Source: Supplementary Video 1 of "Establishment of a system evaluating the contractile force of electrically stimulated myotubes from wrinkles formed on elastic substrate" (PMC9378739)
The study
The authors grow myotubes, differentiated from satellite cells of mouse (C57BL/6N) extensor digitorum longus muscle, on a soft, deformable silicone gel and stimulate them with electrical pulses. They want a simple optical assay of myotube force for testing treatments that affect muscle strength.

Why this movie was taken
It is part of the basic description of the system. Myotubes, about day 5 of differentiation and with no drug treatment mentioned, sit on a Matrigel-coated polydimethylsiloxane gel whose surface was hardened by oxygen plasma. Carbon electrodes deliver 20 mA pulses at 1 Hz (20 ms on, 980 ms off). It is a single grey phase-contrast view with no fluorescent marker; the long cells are myotubes and the area between them is gel surface. The methods give 200x magnification and 16 frames per second; that each of the 137 frames here is one camera frame is not stated. No clock or scale bar is printed.

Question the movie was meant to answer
What, if anything, happens to the myotubes and to the gel surface around them during pulsed stimulation, and how are any changes related in time?

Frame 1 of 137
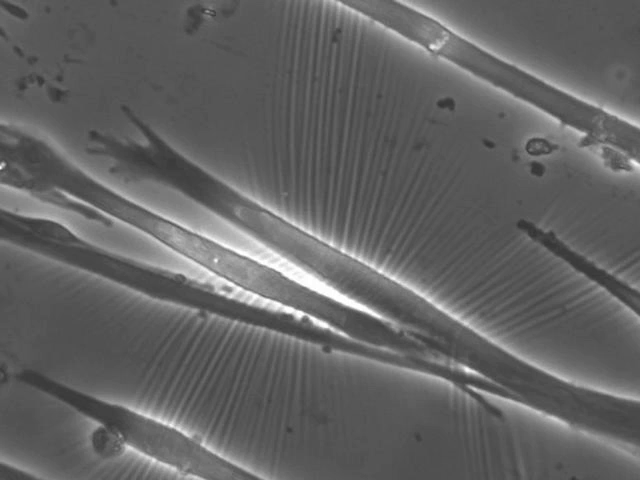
These myotubes are multinucleate muscle cells, made by fusion of satellite-cell progeny, and they grip a Matrigel-coated gel whose stiff, oxidised skin lies over soft silicone. A current pulse should depolarise the myotube membrane. In skeletal muscle generally, the voltage sensor Cav1.1 then opens ryanodine receptors, calcium leaves the sarcoplasmic reticulum, and troponin lets myosin pull on actin until SERCA pumps the calcium back. A myotube that shortens while attached should compress the skin along its axis, and the skin buckles into ridges across that axis. The experiment asks whether each 1 Hz pulse produces such a cycle, and whether the gel follows the cell.

The myotubes are already loading the gel in this frame. Parallel wrinkles leave the flanks of the central bundle roughly crosswise to the cells, fan out into cell-free gel, and also cross the narrow gaps between neighbouring myotubes, so the cells probably share one strained surface. The upper central myotube ends in splayed, finger-like processes, probably adhesions that anchor its pull. Wrinkles are sparse around that tip and dense along the shaft, as expected if the skin is squeezed between anchored ends. One frame cannot separate standing resting tension, from non-muscle actomyosin or partly active sarcomeres, from a twitch already under way; relaxation between pulses would decide.

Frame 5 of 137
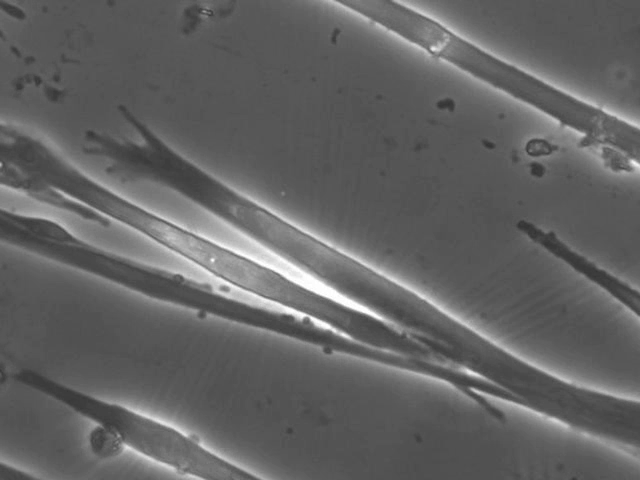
The myotubes are relaxing from a twitch, and the gel recovers with them. Wrinkles on both flanks of the central bundle and in the gaps within it weaken slightly by frame 2 and are faint by frame 5, while the splayed tip of the upper central myotube and the small process at the bundle's far end move outward. Loose debris on the gel beyond the tip glides outward about as far as the tip, so the bundle had dragged the gel inward and both now spring back, probably as SERCA clears calcium, cross-bridges detach and the stretched silicone pulls the cells longer. A bright granule inside the middle myotube swings toward that cell's upper end until frame 3 or 4 and then turns back, so this cell may not relax evenly along its length.

This settles the earlier question: most of the first frame's wrinkling came from a contraction already under way, not standing tension. If these are camera frames, the bundle's ridges took about a quarter second to fade. Relaxation is not complete everywhere: ridges still stand beside the short tapered neighbour, and its round body has moved back less than the bundle's tip. Smooth gel need not mean zero force, because the skin buckles only above a threshold compression.

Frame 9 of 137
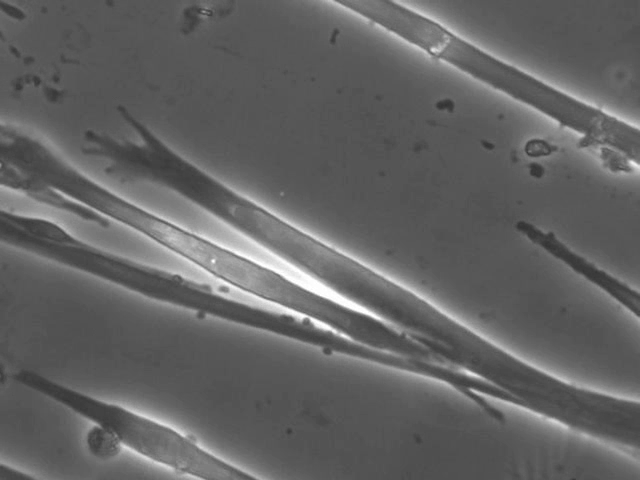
The myotubes are finishing relaxation and settling into the rest phase between pulses. The central bundle had little left to do: its splayed tip covers only the last fifth or so of its return. The short tapered neighbour does more than half of its relaxing here, as its round body moves back and the ridges on both its sides fade, to almost nothing by frame 8. Those ridges therefore belonged to the twitch rather than to resting tension, and relaxation of the whole group took about 0.4 s from the first frame if these are camera frames. The neighbour's later return suggests that it contracts by itself and clears calcium or detaches cross-bridges more slowly, although a loosely attached body or slow local recovery of the gel could also lag.

Below the far end of the bundle the gel does the reverse. A few faint folds are hard to see while the twitch is strong and become clearer as the bundle re-lengthens, so they are not leftovers of the contraction. They probably mark skin that is compressed at rest and eased when the bundle pulls, or a lasting crease that the pull flattens. No new contraction has begun.

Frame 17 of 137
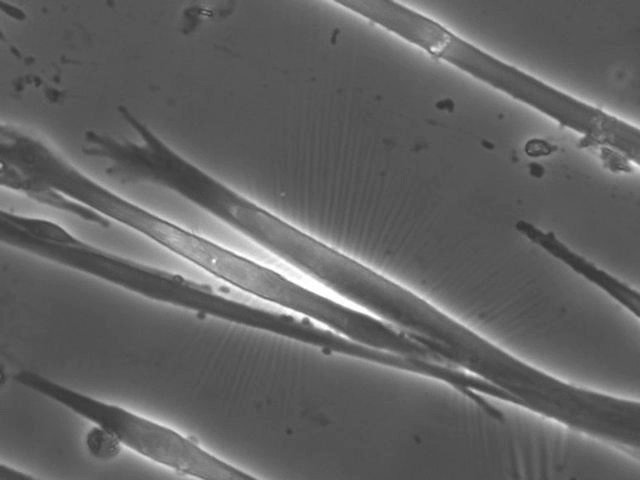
The myotubes of the central bundle have begun a new twitch after resting through frame 16. Between frames 16 and 17, ridges appear together on both outer flanks and faintly in the gaps within the bundle, so the gel starts to buckle within one frame, about 60 ms if these are camera frames. Such an abrupt start fits fast calcium release after a depolarising pulse, though neither is seen here.

The bundle is already shortening: the splayed tip moves toward the far end, and the convergence and the small process beyond it move back toward the tip, closing the span between tip and process by about half a percent. Ridges are still weak for that amount of shortening, as expected if the skin must first be squeezed past a buckling threshold. Little has reached the dark process or the tapered neighbour. This frame therefore catches the rise, not the peak. The folds below the far end, which never fully vanished, deepen in place, so that patch probably sits near its buckling threshold at rest.

The first twitch was caught without its onset, so the interval from it does not yet give a period. One repeat cannot separate pacing from spontaneous twitching.

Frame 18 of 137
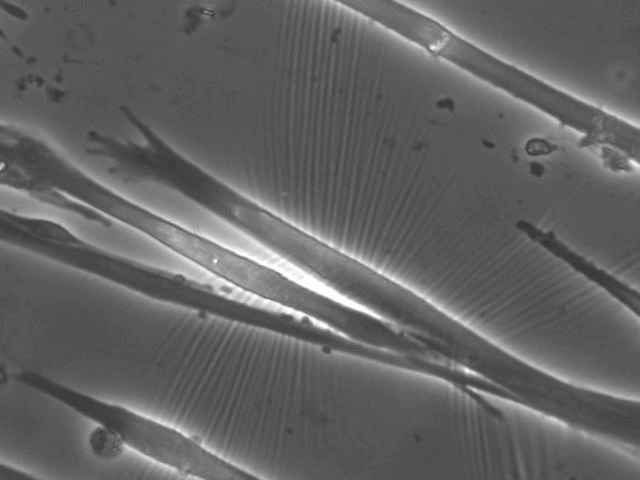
The central myotubes are still building force, so frame 17 did catch the rise. In one more frame the faint ridges on both flanks deepen, lengthen and multiply, reaching the long myotube on one side and the short tapered one on the other, while the gaps within the bundle become clearly ribbed. More cross-bridges are probably engaging while calcium stays high, compressing a wider area of skin past its buckling threshold.

The cells shorten only slightly: the splayed tip and a bright granule within the middle myotube shift toward the bundle's far end, while the convergence and the process beyond it shift the other way, so the span between tip and process is now about 1 percent shorter than at rest. The contraction is therefore nearly isometric, and the eye picks up the ridges far more easily than the change in cell length.

The tapered neighbour's round body now moves at least as far as the splayed tip, and ridges appear beside the dark process across the gel. These cells may be twitching too, or riding on skin pulled by the bundle. The rise now spans at least two frames, about 0.12 s if these are camera frames; the peak is not yet established.

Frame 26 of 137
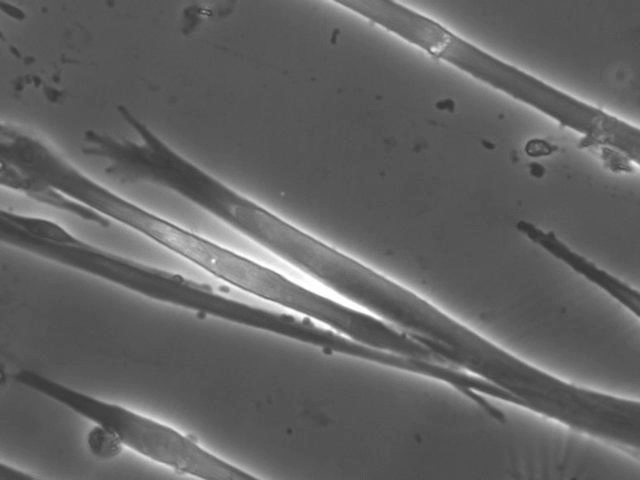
The central myotubes have peaked, relaxed and re-lengthened, so this interval completes one twitch. Ridges are strongest around frames 19 to 21, weaken at 22, are faint by 24 and nearly gone from the bundle's flanks by 25. The bundle's ridges fall only a little more slowly than they rose, but the cells recover more slowly than the ridges: the splayed tip keeps creeping outward after the gel looks smooth, as expected if skin flattens once compression drops below its buckling threshold. If these are camera frames, tension far outlasts a 20 ms pulse, so calcium handling and cross-bridge kinetics probably set its duration.

The middle myotube relaxes unevenly. Its bright granule moves inward to frame 20, swings outward past its resting place by 22 or 23, then drifts back. The part toward the convergence has probably let go while the upper part still holds tension and draws the granule toward itself.

Ridges fade last toward the dark process and around the tapered neighbour, whose round body also returns late. The folds below the bundle's far end weaken at the peak and return as the bundle re-lengthens. Frame 1 most resembles frame 20, near the peak, so the period is probably about 19 frames; the next onset will test this.

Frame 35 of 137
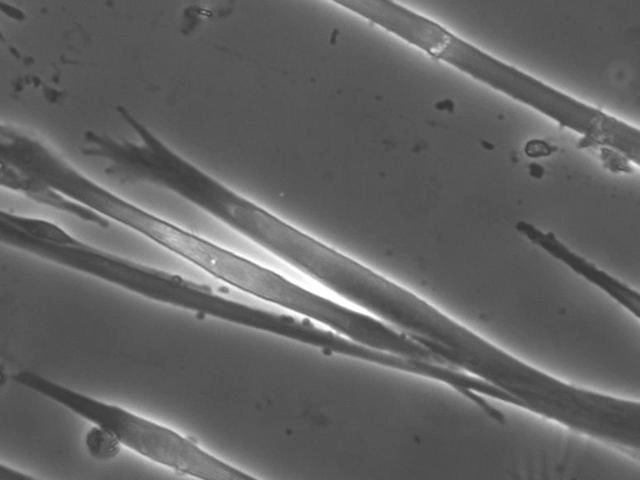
The myotubes stay at rest through this interval, with no sign of a new twitch. The gel along both flanks of the central bundle and between its myotubes remains smooth, and the splayed tip and bright granule hold their relaxed positions. Calcium is therefore probably back below the level that activates the sarcomeres, and no spontaneous contraction is visible in the bundle or its neighbours. Smooth gel still allows some sub-threshold tension.

The folds below the bundle's far end stay at nearly the same strength throughout. A slow tail of relaxation should have faded, so they fit a steady compression of the resting skin or a lasting crease.

The last onset was at frame 17. At 16 frames per second, 1 Hz pacing would have fired the cells again by frame 33, yet none has fired by frame 35. This fits the longer cycle of about 19 frames suggested by matching the first twitch to the second. If pacing is truly 1 Hz and no pulse failed, the movie frames are closer together than 1/16 s, and my times in seconds are somewhat too long.

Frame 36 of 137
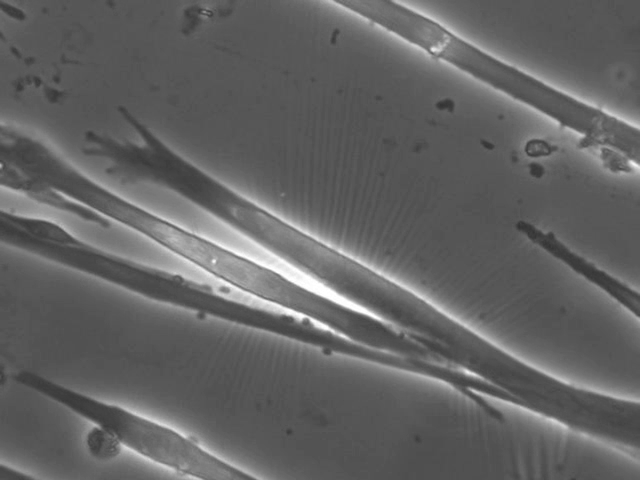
The central myotubes have fired again: between frames 35 and 36 they go from rest to a twitch, and the gel buckles within that same frame step. Ridges appear together on both outer flanks and faintly in the gap between the middle and lower myotubes, while the folds below the far end briefly deepen. Near-simultaneous activation fits a shared electrical pulse and rapid calcium release, though neither is visible.

Shortening is already under way at both ends. The splayed tip moves inward, and the convergence and the process beyond it move back toward it at least as far, so the span between tip and process is about half a percent shorter; the granule and the bodies between them move less. That is roughly a third of the full shortening of the previous twitch, whereas the ridges have reached a smaller share of their strength, which again suggests a buckling threshold. Little has reached the dark process or the tapered neighbour. The ridges fan from the bundle, with none clearly starting at the long myotube, so the bundle probably drives this early deformation.

Onsets at frames 17 and 36 give a 19-frame cycle. With 1 Hz pacing, each frame would be about 53 ms. One measured interval supports pacing but does not yet prove it.

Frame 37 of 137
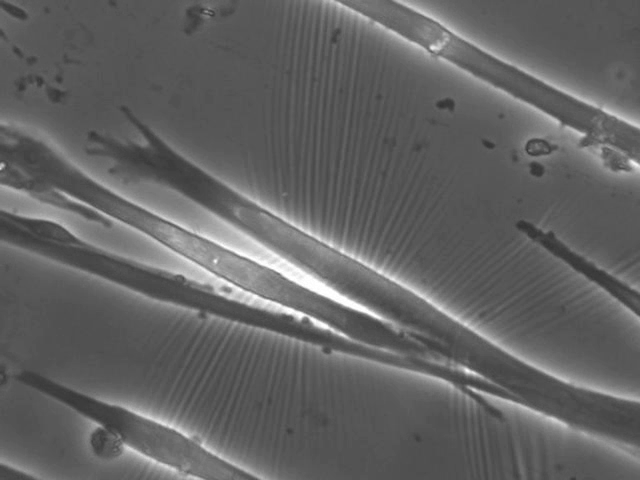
The myotubes are in the steep part of the force rise, repeating the step from frame 17 to 18: onset in one frame, strong buckling in the next. More cross-bridges are probably engaging while calcium is still high. The faint ridges on both flanks deepen and lengthen until they span the gel to the long myotube on one side and the tapered one on the other, and the gaps within the bundle become ribbed.

The cells now shorten measurably, with the span between the splayed tip and the process beyond the convergence about 1 percent shorter than at rest. The tip moves toward the far end and the bright granule about half as far. The convergence is not an anchor: it moves back toward the tip almost as far as the tip moves toward it. The point that stays still along the cell axis lies part-way along the lower myotube, so both ends yield and the skin between them is squeezed.

Ridges also appear on the far sides of the tapered cell and the dark process, and the tapered cell's round body moves about as far as the tip. Those neighbours may be contracting too, though strain carried through the skin remains possible. The peak is not yet established.

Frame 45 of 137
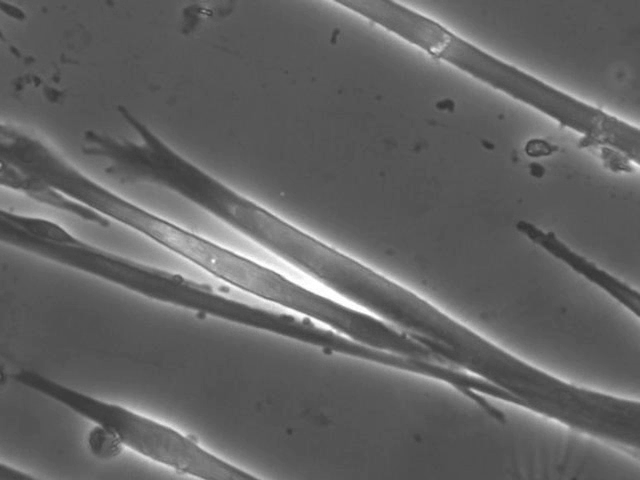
The central myotubes have passed their peak, relaxed and re-lengthened, completing a second full twitch with nearly the same time course as the first. Ridges are strongest around frames 38 to 40, weaken at 41, are faint by 42 and almost gone by 44, matching the earlier sequence shifted by 19 frames. That repeatability strengthens the case for pacing. It also suggests that each cycle releases and clears similar amounts of calcium and that the gel recovers elastically between cycles, with no obvious fatigue or summation over two twitches.

At the peak the span between the splayed tip and the far process is about 1.3 percent shorter, and both ends then return as the skin flattens. The granule in the middle myotube again overshoots: by 41 or 42 it lies beyond its resting place toward the upper end, then drifts back. The uneven relaxation along this cell is therefore repeatable. The round body on the tapered neighbour comes back later than the bundle's tip and is not yet home.

Ridges again linger toward the dark process and beside the tapered neighbour, and the folds below the bundle's far end return. If pacing is 1 Hz, buckling lasts roughly 0.4 to 0.5 s, leaving about half of each cycle for rest.

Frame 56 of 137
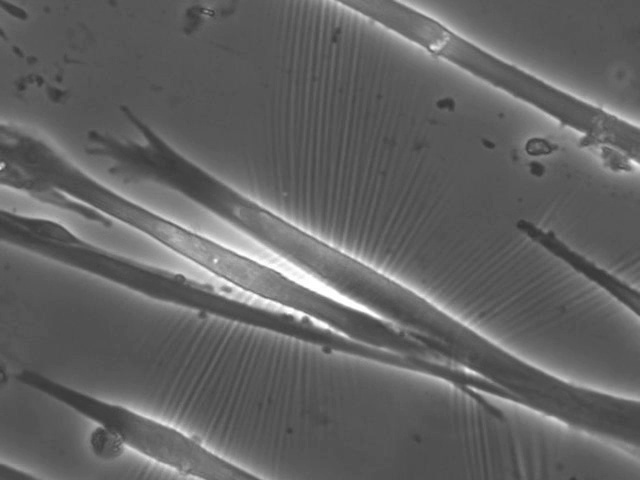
The central myotubes rest through frame 54 and then fire a third time, with faint ridges at 55 and a strongly buckled gel by frame 56. No ridges form on the bundle's flanks or in its gaps during the rest, so no spontaneous twitch intervenes; only the folds below the far end persist. The 19-frame cycle predicted onset at frame 55, and frame 56 matches the second rise frame of the last twitch (37). That supports pulse-locked excitation, presumably followed by calcium release and cross-bridge recruitment, although the pulse itself is unseen.

The splayed tip moves toward the far end and the bright granule about half as far, while the convergence and the process beyond it come back toward the tip; the span between tip and process is already about 1 percent shorter. Debris on the gel well beyond the tip moves the same way and about as far as the tip itself. The bundle therefore drags a broad area of skin inward with its end, while the skin along its shaft, caught between two ends moving together, is compressed.

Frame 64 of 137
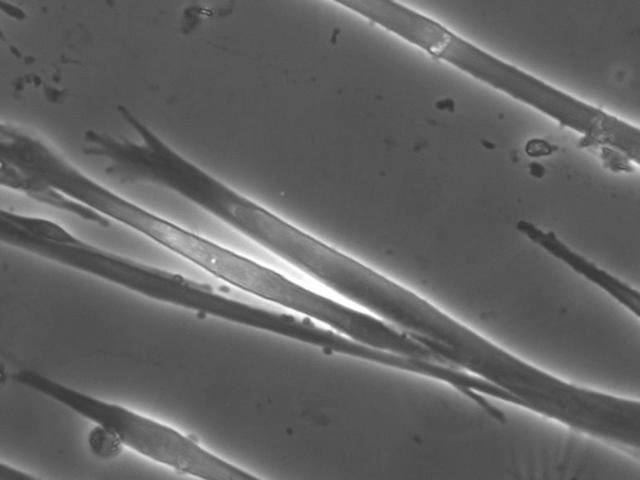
The myotubes have peaked, relaxed and re-lengthened, completing a third twitch. Ridges are strongest around frames 57 to 59, weaken at 60, are faint by 61 and essentially gone from the flanks by 63. This matches the second twitch shifted by 19 frames, so the cells still show no visible fatigue or summation, which suggests that calcium release and removal are similar each cycle.

As tension falls, the ridges fade largely in place rather than spreading apart. In wrinkling films generally, skin and substrate stiffness set the spacing while compression beyond a threshold sets the amplitude [PMC7109029], so fading probably tracks declining cell force.

The splayed tip and the debris beyond it return together, consistent with elastic recoil of the gel, while the granule again overshoots before settling. The neighbours differ. The tapered cell's round body lags and is about a third of the way from home at 64. The long myotube's bright seam, which had been drawn along that cell's own axis while the gel beside it moved another way, also returns late, so that cell probably contracts as well. The dark process's tip moves only as far as the gel around it and may be carried. Folds below the bundle's far end are visible again.

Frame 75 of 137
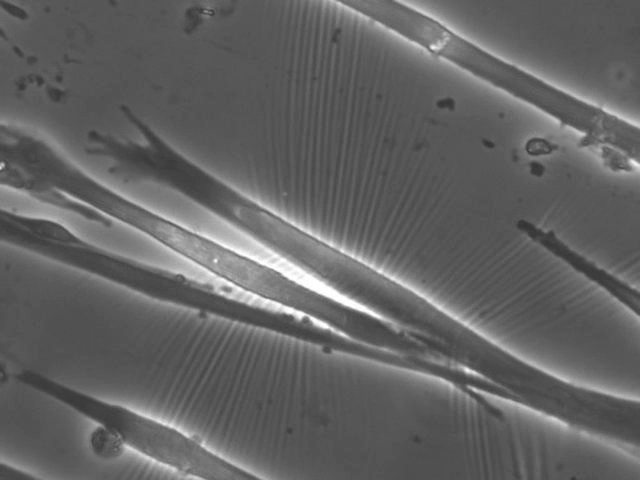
The central myotubes rest through frame 73, then contract a fourth time, and the gel is strongly buckled by frame 75. Throughout the rest, the flanks and gaps stay smooth once the last twitch has died away, the cells hold position and only the folds below the bundle's far end persist. Faint ridges return at frame 74, exactly when the 19-frame cycle predicted, and frame 75 is the second frame of the rise. Such regular firing, with no extra twitches, favours pulse-locked excitation over spontaneous activity, although the pulse is unseen.

The splayed tip again moves toward the far end, while the small process beyond the convergence moves back toward the bundle almost as far, shortening the span by about 1 percent. Their opposite motions show the two sides drawing together around a nearly still point, as expected of sarcomeres pulling inward on both ends, rather than the whole bundle sliding. This inward pull probably compresses the skin between them. The dark process's tip shifts slightly sideways with the surrounding gel rather than along its own axis, despite ridges on both its sides, so passive spread of strain remains plausible there.

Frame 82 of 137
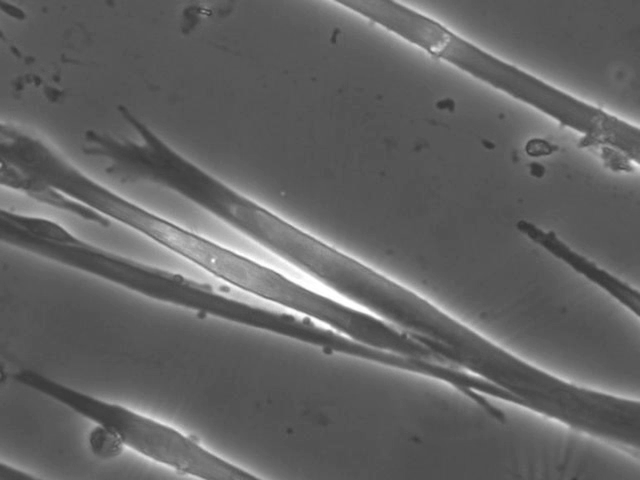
The central myotubes reach peak tension, relax and re-lengthen, completing a fourth twitch on the same schedule as before. Ridges are strongest around frames 76 to 78, weaker at 79, faint at 80 and nearly gone from the bundle's flanks by 82. The splayed tip returns outward while the process beyond the convergence moves the other way, so both sides of the still point recoil as cross-bridges presumably detach, and four similar cycles show no visible fatigue. The granule swings past its resting place at 79 and 80 and then comes back, so the middle myotube again relaxes unevenly along its length.

Relaxation is not uniform across the gel. Beside the lower myotube, ridges nearest the convergence weaken by 78 and fade first, while those toward the tapered cell remain clear at 79. On the tapered cell's far side and toward the dark process, ridges outlast those reaching the long myotube and are still faintly present at 82. The tapered cell's round body is then only half-way home, although the bundle's tip has almost finished. The cells may relax at slightly different times, or these patches may have different peak strain or buckling thresholds; the late body favours later relaxation of the tapered cell. Folds below the far end are visible again.

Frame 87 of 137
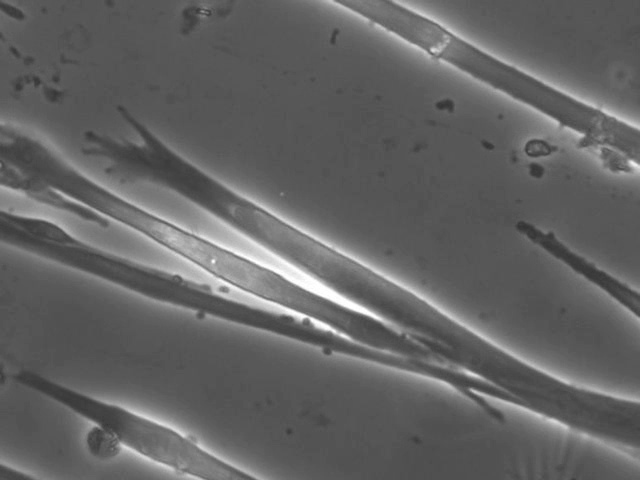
The myotubes finish relaxing and then rest, with no new contraction through frame 87. The bundle's own recoil was almost complete by frame 82: its splayed tip creeps only slightly farther and the granule settles into place. What remains is mostly the neighbour's. The round body on the tapered cell travels the second half of its return over these frames, and the last ridges beside that cell and toward the dark process fade over the first three frames or so, leaving smooth gel along both flanks.

Body and ridges fading late together suggests that the tapered cell itself relaxes later than the bundle, with slower calcium removal or cross-bridge detachment, rather than only a loosely attached body lagging behind. Slow viscoelastic recovery of the gel could add to the tail, but gel beyond the bundle's tip shows little of it.

The folds below the bundle's far end persist through yet another rest, as expected of a steady resting compression or a lasting crease. A 19-frame cycle puts the next onset near frame 93, so quiet here fits pulse-locked firing.

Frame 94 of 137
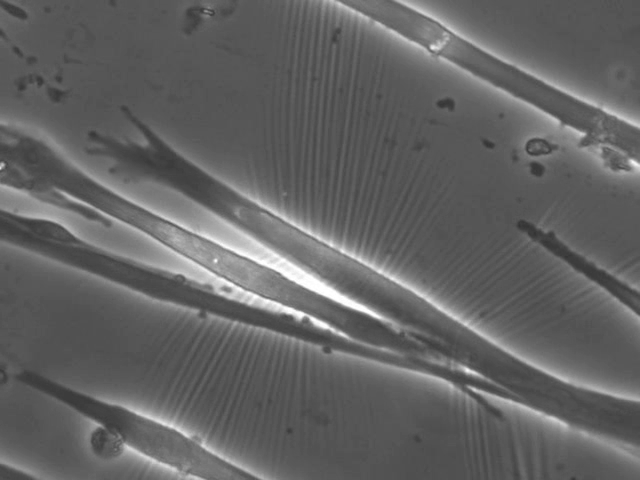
The central myotubes rest through frame 92 and fire a fifth time at 93, exactly when the 19-frame cycle predicted. Onsets seen at 17, 36, 55, 74 and 93 are all whole cycles apart, so the rhythm has slipped by less than about half a frame over four cycles; that precision strongly favours pacing by the pulses over spontaneous firing. Faint ridges appear together on both flanks and in the gaps at 93, then deepen and extend to the neighbouring cells at 94, as myosin probably loads the skin.

The splayed tip moves inward and the process beyond the convergence moves back toward it, so that span shortens by about 1 percent. Gel debris beyond the tip moves about as far as the tip, debris above the shaft somewhat less, and debris beside the long myotube hardly at all along the bundle's axis, though it shifts a little sideways. That gradient supports axial compression of the skin where it buckles, driven mainly by the bundle.

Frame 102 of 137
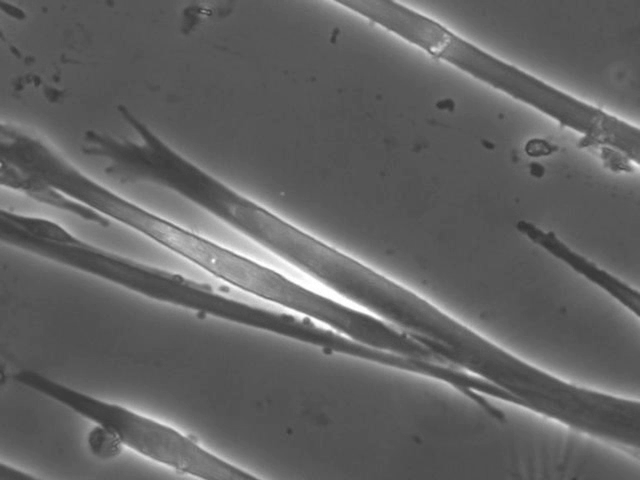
The central myotubes reach peak tension, relax and re-lengthen, completing a fifth twitch. Ridges are strongest around frames 95 to 97, weaken at 98, are faint by 99 and nearly gone from the bundle's flanks by 101, so tension falls mainly over about three or four frames, as before. The splayed tip returns outward and the process beyond the convergence moves the other way. The granule overshoots its resting place at 98 and 99, while the upper end of the middle myotube is still drawn in and the convergence has nearly recovered: one stretch of that cell is still short while the next has already given way. Five similar cycles suggest that calcium release and clearance and gel recoil remain steady, with no visible fatigue.

The uneven fading also repeats. At 99, ridges between the lower myotube and the tapered neighbour survive best close to that neighbour, and those on its far side are still almost at full strength. Strain carried only from the bundle should weaken with distance and fade with the bundle, so this favours the tapered cell contracting itself and relaxing slightly later, although a locally lower buckling threshold could contribute. Ridges facing the dark process also linger to 101, and the folds below the bundle's far end are visible again.

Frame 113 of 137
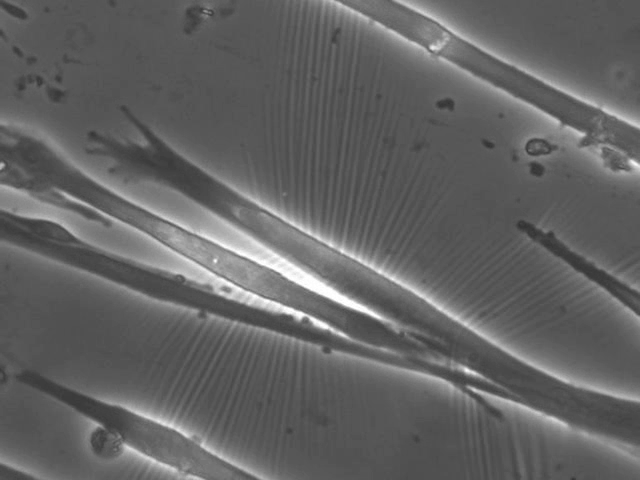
The central myotubes rest through frame 111 and then contract a sixth time, with faint ridges at 112 and the gel strongly buckled by frame 113. The 19-frame cycle predicted onset at 112, so this again fits pulse-locked excitation. The smooth flanks and motionless cells late in the rest show no extra twitch, so calcium presumably stays below the activating level until the next pulse.

The splayed tip and the debris beyond it move inward together, the bright granule about half as far, and the process beyond the convergence nearly as far the other way. The span is about 1 percent shorter at this frame, as at the same stage of earlier twitches, with no visible fatigue.

Below the bundle's far end, the standing folds persist through rest and deepen a little at 112, but by 113 they are weakening while the twitch adds finer ridges beside them, nearer the small process. Resting and active compression therefore occupy neighbouring gel and do not simply add. As the far end is pulled inward, the skin beyond it is probably eased while the skin nearer the process is squeezed. The tapered neighbour's round body again shifts about as far as the tip, and ridges reach its far side, still compatible with its own contraction or with drag.

